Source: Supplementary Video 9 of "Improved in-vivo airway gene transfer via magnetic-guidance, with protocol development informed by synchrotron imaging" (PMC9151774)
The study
The authors use synchrotron phase contrast X-ray imaging to watch magnetic particles in glass capillaries and in rat tracheas under applied magnets, to help develop airway gene delivery.

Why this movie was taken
It tests one of several magnet arrangements. A live, anaesthetised wild-type female Wistar rat lies supine, mouth to the right, lungs to the left. MP5 particles (0.25 µm, 98% iron oxide, no gene vector) were given into the trachea with two magnets, one above and one below, set to attract. The upper magnet is then moved right and left. Single greyscale panel, no stain: contrast comes from X-ray phase and absorption, and the view is a two-dimensional projection through all tissues. The black line with a white luminal edge is the fluid-air interface; cartilage rings look like paving; a round air bubble is near the centre. One image per breath, played about 15-25 times normal speed; no clock or scale bar. The original camera field was about 1.1 mm wide; any cropping is unknown.

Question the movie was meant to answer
With two attracting magnets, where are the particles, how are they arranged, and what happens when the upper magnet moves?

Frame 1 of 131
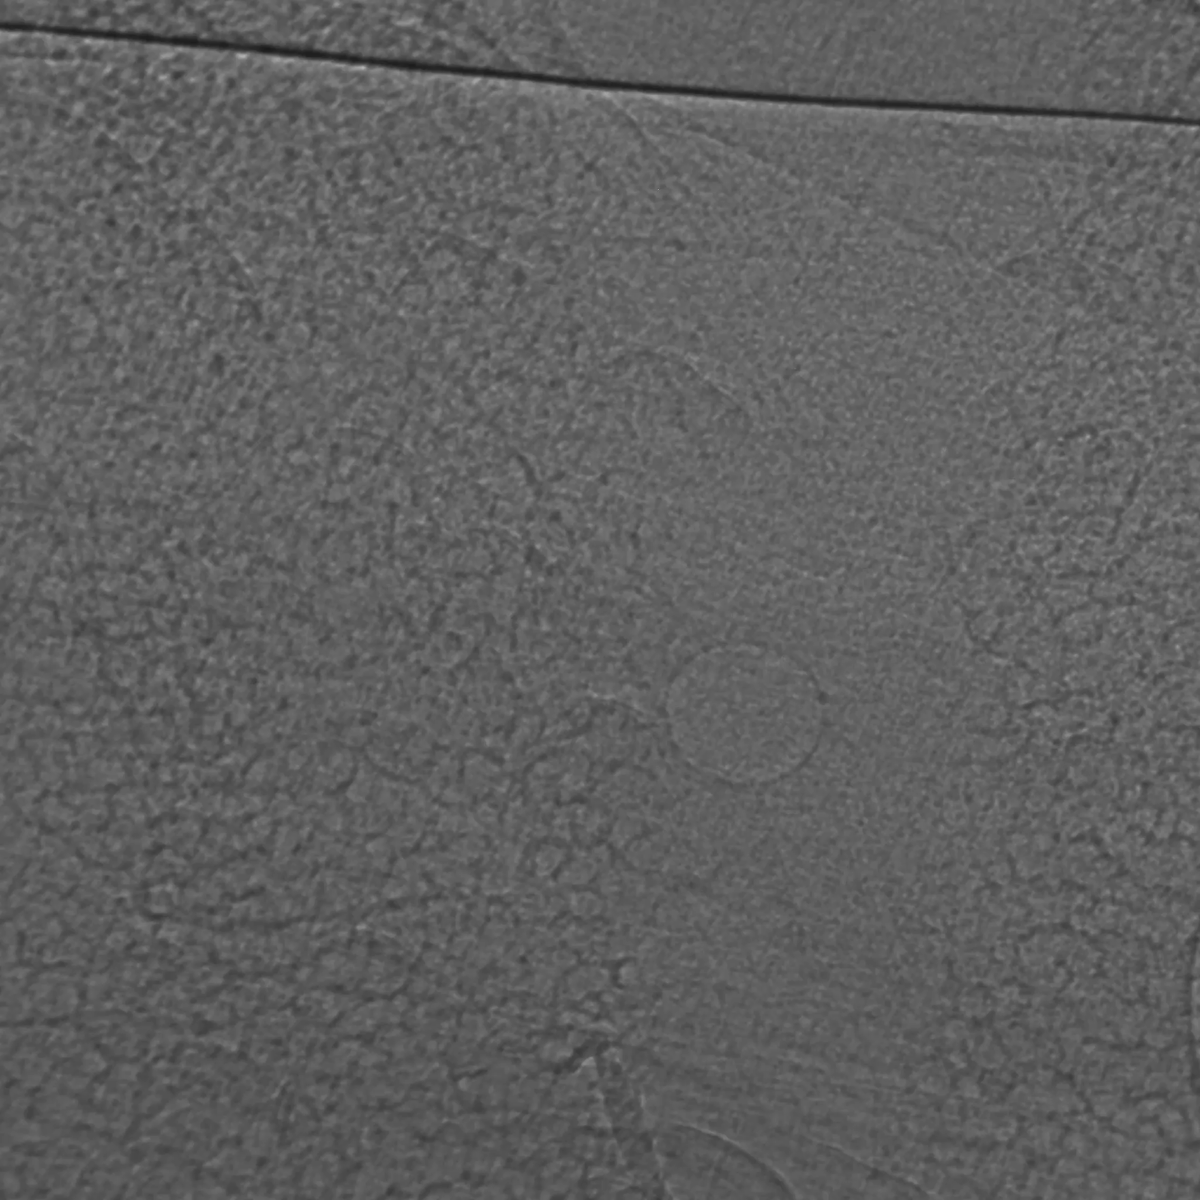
The rat trachea is an air-filled tube held open by C-shaped cartilage rings, with softer connective tissue between them. Its ciliated epithelium, under a thin layer of liquid and mucus, normally carries deposited particles toward the mouth, so a gene vector has little time to enter cells. Magnets might hold vector-carrying particles against the wall for longer. Here vector-free iron oxide particles test the physics: between attracting poles they should magnetise and join end to end along the field, and moving the upper magnet asks whether they follow.

At this moment the airway is open, its upper, ventral surface marked by the sharp air-fluid boundary, with the lumen below. Two cartilage zones flank a smoother strip, probably the tissue between neighbouring rings; their paving most likely reflects chondrocytes in their lacunae. Because the side walls project over the lumen, this texture overlies the airspace. The round bubble lies over the strip, but its depth is unknown.

Just below the ventral surface, beside the lung-side ring, very faint parallel lines slope with their ventral ends toward the lungs. They could be particle strings or wall folds; one frame cannot tell, and a longer fold runs close to them. Single 0.25 µm particles would be too small to pick out, so dispersed particles remain possible. One frame cannot show mucociliary transport either.

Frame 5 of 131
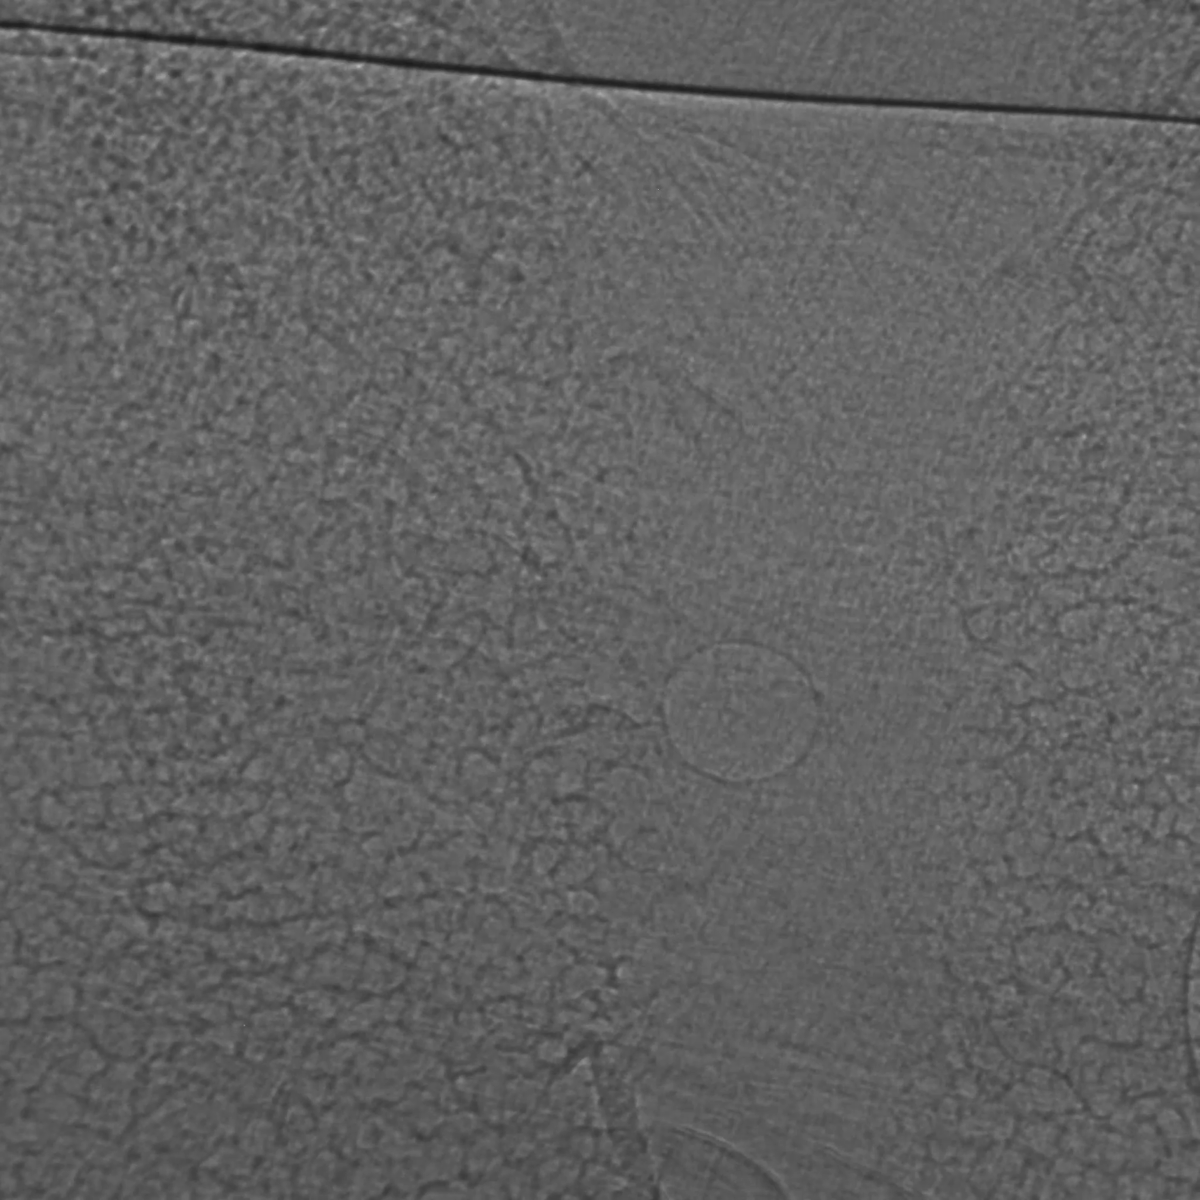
A set of fine, parallel lines becomes clear just below the ventral surface, beside the lung-side ring, and these are probably particle strings. Their ventral ends lean toward the lungs by about 35 degrees from the dorsoventral direction, and that lean does not change over these four breaths. Evenly spaced, parallel lines are what chains of magnetised particles should form in a field, since their north and south poles join end to end while neighbouring chains repel. Wall folds remain possible until the lines are seen to move.

The trachea itself holds steady. The air-fluid boundary keeps its slope and sharpness, so the airway returns to nearly the same calibre at each imaged point of the breathing cycle. The cartilage texture changes from breath to breath, most likely because the near and far walls overlap a little differently in projection, not because the chondrocytes rearrange.

The bubble keeps its size and its place against the strip. It is probably pinned in surface liquid or lies outside the ciliary stream, so its stillness does not show that mucociliary transport has stopped.

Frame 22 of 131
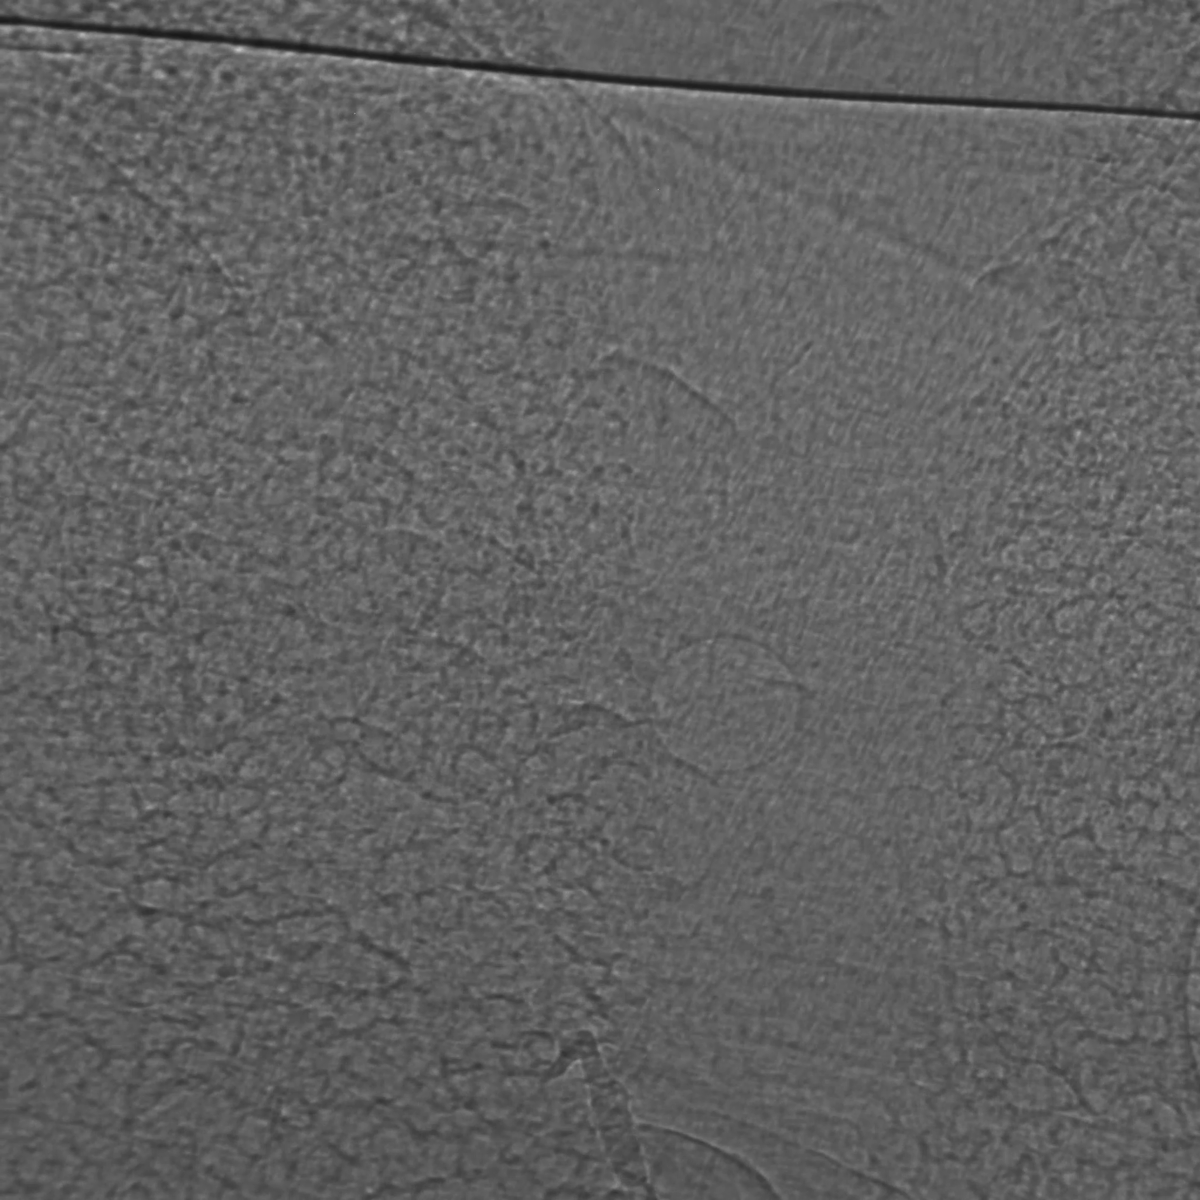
The strings beneath the ventral surface begin to turn, which is the first clear response to the moving magnet. They keep leaning lungward by about 35 degrees until roughly the eighteenth breath, then swing toward upright within about four breaths and now lean by less than 10 degrees. The long fold beside them keeps its direction, so the wall has not rotated; chains of magnetised particles would turn like this as the field tilted. The magnet is outside the field, so its travel toward the mouth is inferred. A weaker texture over the inter-ring strip nearer the dorsal side swings the same way, so strings probably extend well beyond this cluster.

A separate coarse, steep grain comes and goes from breath to breath. It also fills the tissue ventral to the lumen and keeps one angle, so it is probably overlying tissue blurred by motion and not strings.

The trachea shifts only slightly and its air-fluid boundary stays smooth. The bubble drifts lungward by about a tenth of its diameter, partly with the wall, and so still looks pinned.

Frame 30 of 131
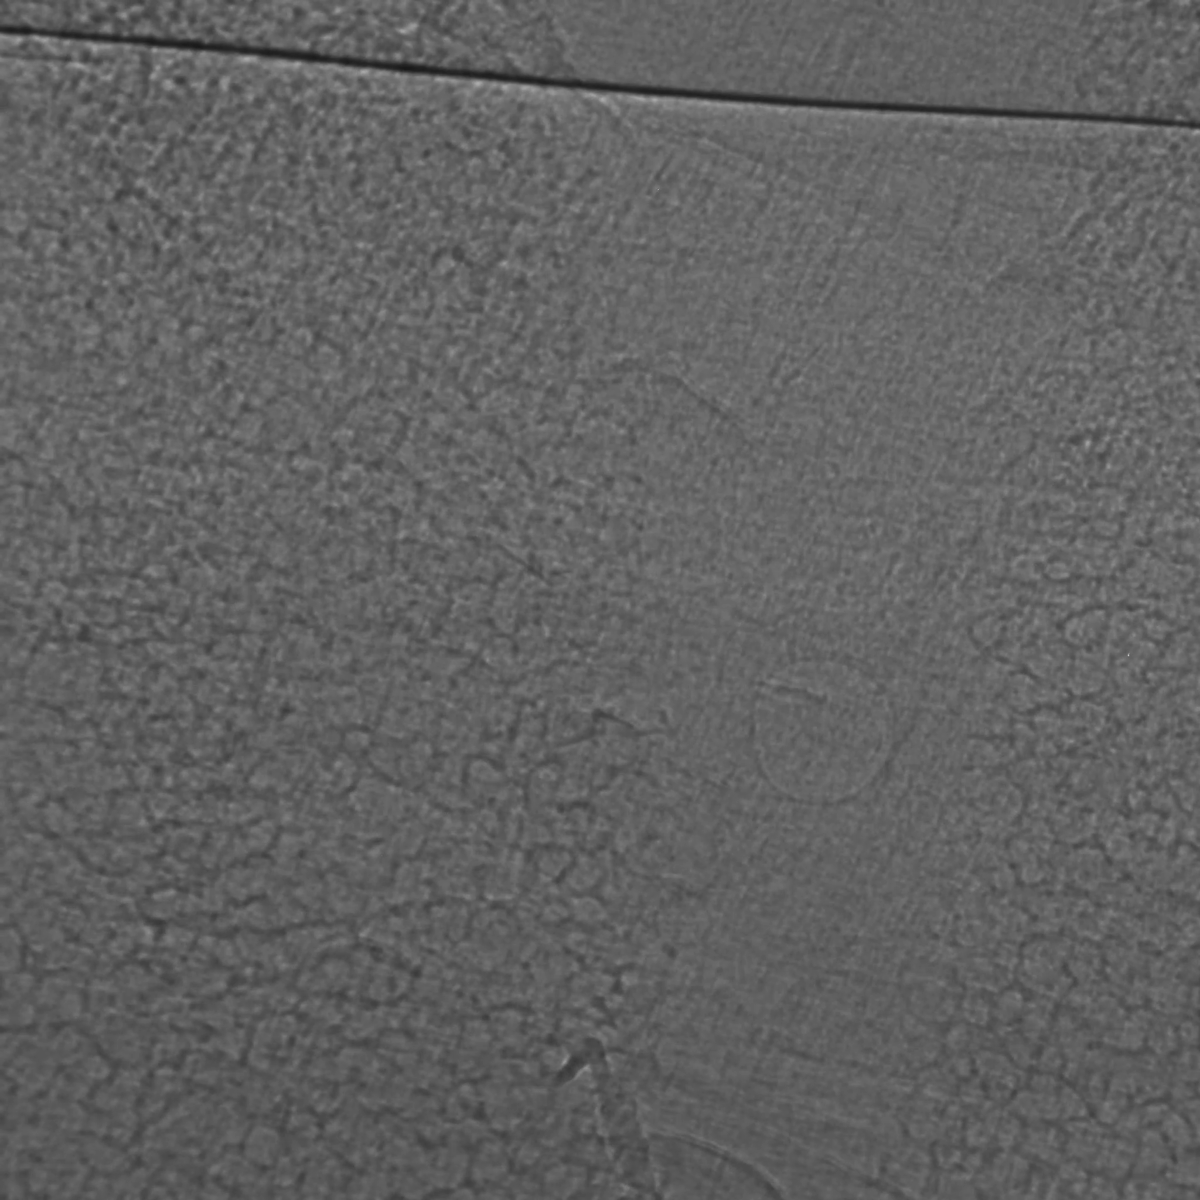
The particle strings swing past upright and now lean toward the mouth by about 30 degrees at their ventral ends, completing a turn of some 65 degrees in about twelve breaths. The field has most likely tilted because the upper magnet moved toward the mouth.

The bubble follows. It stays put until the strings near upright, then advances mouthward by about two-thirds of its own diameter, keeping its size and sinking slightly toward the dorsal side. It slides past wall features that shift only about a tenth as far, so movement of the whole trachea cannot explain this. My earlier reading that the bubble was pinned does not hold here.

The close timing suggests that turning strings push the bubble or drag the liquid around it. Cilia would also move it mouthward, and liquid pushed by a slight airway deformation could do so too; this single advance cannot separate them.

The ventral air-fluid boundary shifts slightly inward but stays smooth. Background grain partly hides the strings during the swing.

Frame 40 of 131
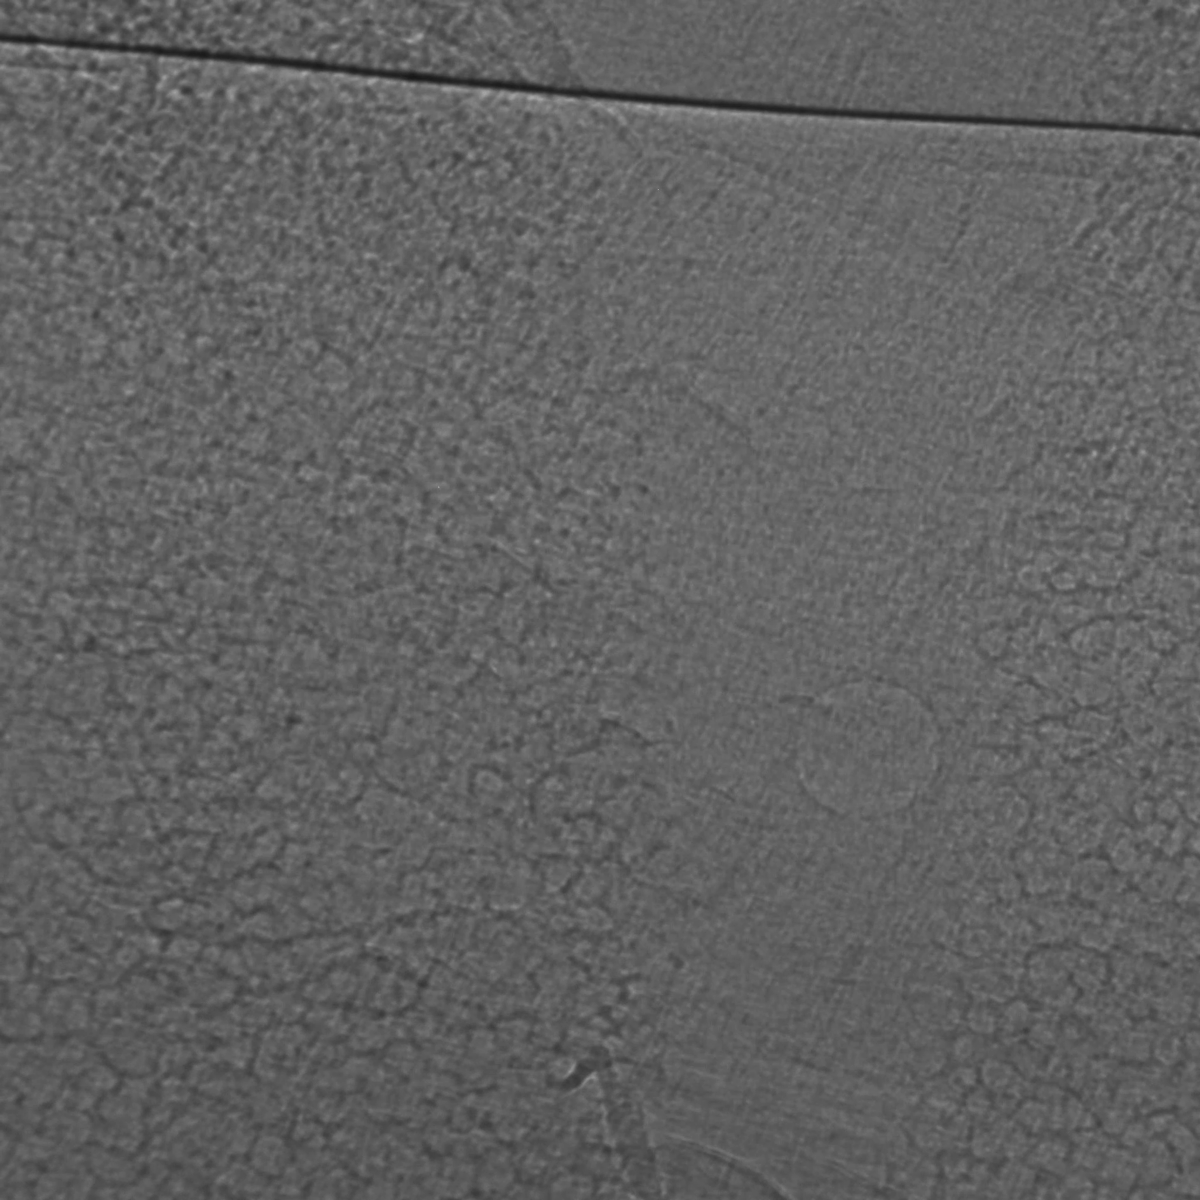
The strings, now turned toward the mouth, stop swinging and settle at a lean of about 35 to 40 degrees, as they would once the upper magnet had come to rest. As they settle, the bubble slows: it advances by about a third of its diameter over these ten breaths, against two-thirds over the previous eight. The short wall line that lay inside the bubble's outline now meets its lung-side edge, so most of this is still sliding past the wall.

Fast movement during the turn and slow movement after it would fit a bubble pushed by the strings or by the liquid they stir. Ciliary drive may account for the continued creep, and patchy ciliary activity, thicker mucus or drag could each contribute to the slowing.

The ventral air-fluid boundary and the wall features nearer the dorsal side move dorsally together by a small, similar amount. The whole trachea has therefore probably shifted, which accounts for some of the bubble's apparent sinking.

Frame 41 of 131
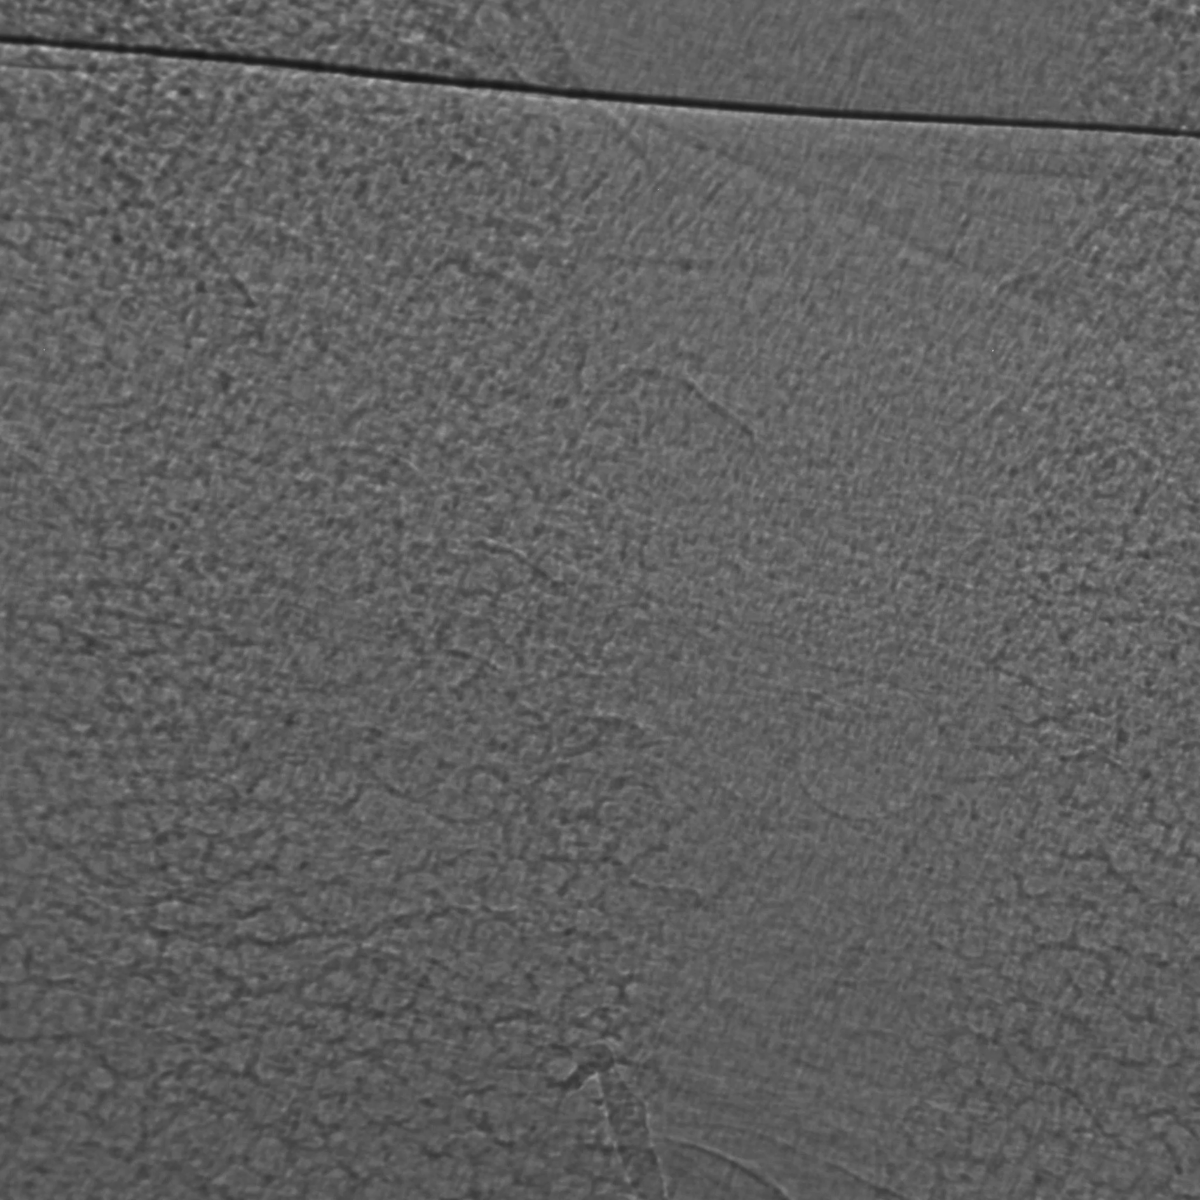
The particle strings hold their mouthward lean of about 40 degrees over this single breath, so the field between the magnets is probably steady. The trachea makes no lasting change either: the ventral air-fluid boundary and the fixed structure near the dorsal side return to almost the same places. Yet the cartilage texture changes across both rings. With the boundary so steady, chondrocytes cannot have rearranged this quickly; more likely one side wall shifted slightly against the other, or the projected contrast of their overlapping textures changed.

The short oblique line over the inter-ring tissue sharpens at the site where it appeared before. It keeps its direction while the strings have turned, so it behaves like a wall fold or liquid edge.

The bubble's rim has faded to little more than its dorsal arc, but that arc has barely moved. This is probably lost contrast, not bursting or drainage, and one breath is too short to show whether mouthward transport continues.

